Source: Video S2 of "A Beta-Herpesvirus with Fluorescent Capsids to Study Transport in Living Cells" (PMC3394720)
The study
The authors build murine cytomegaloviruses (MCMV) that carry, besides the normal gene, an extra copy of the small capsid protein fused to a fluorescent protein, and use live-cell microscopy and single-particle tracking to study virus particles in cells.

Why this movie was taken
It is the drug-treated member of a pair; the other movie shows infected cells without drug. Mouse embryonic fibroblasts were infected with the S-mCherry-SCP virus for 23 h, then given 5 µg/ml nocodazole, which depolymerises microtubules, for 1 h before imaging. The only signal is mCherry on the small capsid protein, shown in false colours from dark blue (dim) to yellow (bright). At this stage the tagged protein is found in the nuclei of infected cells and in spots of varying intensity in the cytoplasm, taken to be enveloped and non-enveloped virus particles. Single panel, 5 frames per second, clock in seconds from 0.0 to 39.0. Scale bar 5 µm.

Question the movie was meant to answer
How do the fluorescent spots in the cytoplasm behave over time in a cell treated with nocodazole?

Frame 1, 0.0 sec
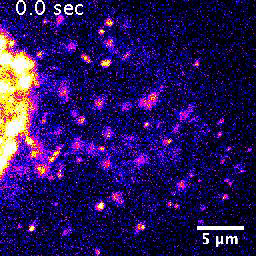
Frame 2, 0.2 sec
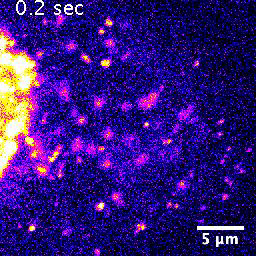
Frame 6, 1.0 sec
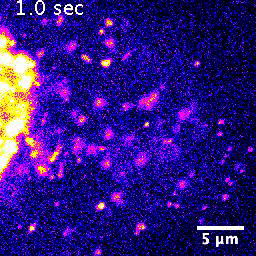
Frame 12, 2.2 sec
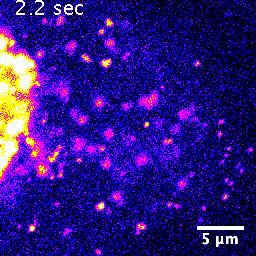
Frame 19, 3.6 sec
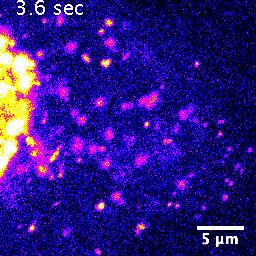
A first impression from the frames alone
One very dim object makes slow, intermittent but net inward progress while its neighbours stay caged. Seen: the signal ends several micrometres from its start (about 2.7 µm by 33 s and about 3.7 µm by 39 s in the notes). Its path is mostly toward the nuclear side of the cell, with drift (0-12 s), a hold (about 12-18 s), a faster shift (about 19-22 s), another hold, and a late step (35.6-36.4 s). Nearby spots stay within a few tenths of a micrometre, so neither bulk cytoplasmic flow nor stage drift explains it. Inference: persistent direction with stop-and-go timing is less typical of free diffusion. It may report an actin- or membrane-driven carrier, or a nocodazole-resistant microtubule. Identity across the last step is uncertain.

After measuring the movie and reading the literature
One moving virus spot outside a drug-frozen cell
In one cell whose viral spots are almost all frozen after microtubule removal, a single dim fluorescent particle travels about 3.5 µm in 39 s, but it moves outside the cell outline drawn by the authors and mostly alongside the cell rather than inward, so it may be a virus particle on the cell surface or a thin extension, which this movie cannot prove.

What cannot be tested comes first: this is one object in one cell, with no membrane, actin or tubulin marker and no second drug movie. Where it sits relative to the membrane, and what drives it, is inference.

Seen: nocodazole freezes almost everything. Of 32 spots followed automatically, 0 moved more than 0.5 µm net, against 19 of 38 in the untreated movie. One dim spot by the scale bar is different. It stands well above noise (7.6 SD against 2.2-3.2 in nulls), is present in 186 of 196 frames with no rival in its corridor, and ends 3.5 µm from its start. Only the step at 36 s leaves its identity open; about 2.7 µm precedes it. It is not quite alone: a second spot hops about 0.6 µm once, inside the cell.

Two parts of the first reading fail. The motion is hardly inward: it runs 65 degrees off the nuclear direction and gains about 1 µm on the nuclear centroid. And it is not clearly cytoplasmic: 0 of 65 positions lie inside the outline that the authors drew on this cell, and the local signal equals empty corners (78 against 77-85). That depends on the line: pushed out by 0.9 µm it would enclose 22 of 65, by 2.7 µm 63 of 65.

The persistence is partly real. Free diffusion at the matched rate reaches the observed straightness, step correlation and net distance in 0.7%, 0.6% and 2.2% of walks; diffusion along a line in 3.9%, 2.8% and 4.9%. Without the doubtful last step this weakens to 7%, 1.5% and 11% for a line, and the MSD exponent is ordinary. The spot also runs backward by 0.58 µm. Some drift is likely; a motor is not shown.

The authors' extracellular MCMV particles slide along protrusions at 0.10 µm/s with stops and reversals; this one averages 0.09 µm/s. HPV-16 transport on protrusions survives nocodazole. I favour a surface- or fibre-bound virus particle (50%), then actin-driven motion in a dark lamella (25%), a resistant microtubule (10%), or a neighbour's process or the dish (10%).

The paper reports that 15% of nocodazole tracks stay mobile and about 6% look directed, but did not plot this object: no track lies there in Fig 7, and its MSD is about 14 times the steepest curve in Fig 8B. It therefore does not bear on their number. The kind of motion is known; one more unlabelled example is all that is added.

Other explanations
(1) Particle inside a thin, dark peripheral lamella, drifting with actin or myosin: 25%. For: excess straightness even against 1D diffusion. Against: no haze above empty corners; reversal and a 1.3 µm/s step do not fit steady flow of about 0.04 µm/s, though bursts are possible. (2) Nocodazole-resistant microtubule in the cell: 10%. For: persistence, burst speed, the authors' own suggestion. Against: outside the outline, mostly tangential. (3) On or in a process of an unseen neighbouring cell, or loosely held on the dish: 10%; no marker to test it. About 11 stationary peaks also lie outside the outline, some probably noise, so signal outside the cell is not unique. (4) Free particle in medium or other: 5%. (5) Two objects joined at 36 s: about 15% for that step only, overlapping the others; about 2.7 µm precedes it. (6) Noise, stage drift or bulk flow: excluded.

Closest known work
Nearest: PMC2518865 (opened): HPV-16 pseudovirions on the outside of filopodia and retraction fibres show near-1D diffusion or directed drift (2.2±0.8 µm/min), and nocodazole does not affect the directed transport. Same: microtubule-independent viral motion at a cell's edge. Differs: other virus, entry rather than late infection, outside location proven, drift steady and slower than the bursts here. PMC3394720 (source, opened): residual mobile particles in nocodazole, and extracellular MCMV moving on protrusions without drug. PMC2262946 (passages read): MHV-68 virions on actin fronds; nocodazole reduces those fronds. PMC5923460 (review, passages read): surfing and surface drift are common to many viruses. PMC9352052, PMC4256261: search openings only, not opened, no match seen. Left as new: only that one MCMV-labelled object does this beside a nocodazole-treated, late-infected fibroblast.

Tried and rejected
Stage drift and duplicate frames; noise track; two coexisting objects. 'Faint haze under the track shows cytoplasm': dropped, since like-for-like raw values equal the corners. '1D confinement explains the straightness': weakened by simulation. 'Net distance is ordinary for diffusion': true only for D 0.03-0.05; at matched D it is 2.2% (8% without the last step). First simulation lacked frame blur and is superseded. The tracker simulation discards walks leaving its patch, which may understate straightness. The neighbour survey masks the scale-bar corner and favours brighter spots. Several statistics were tried on one track and no correction was made for that.

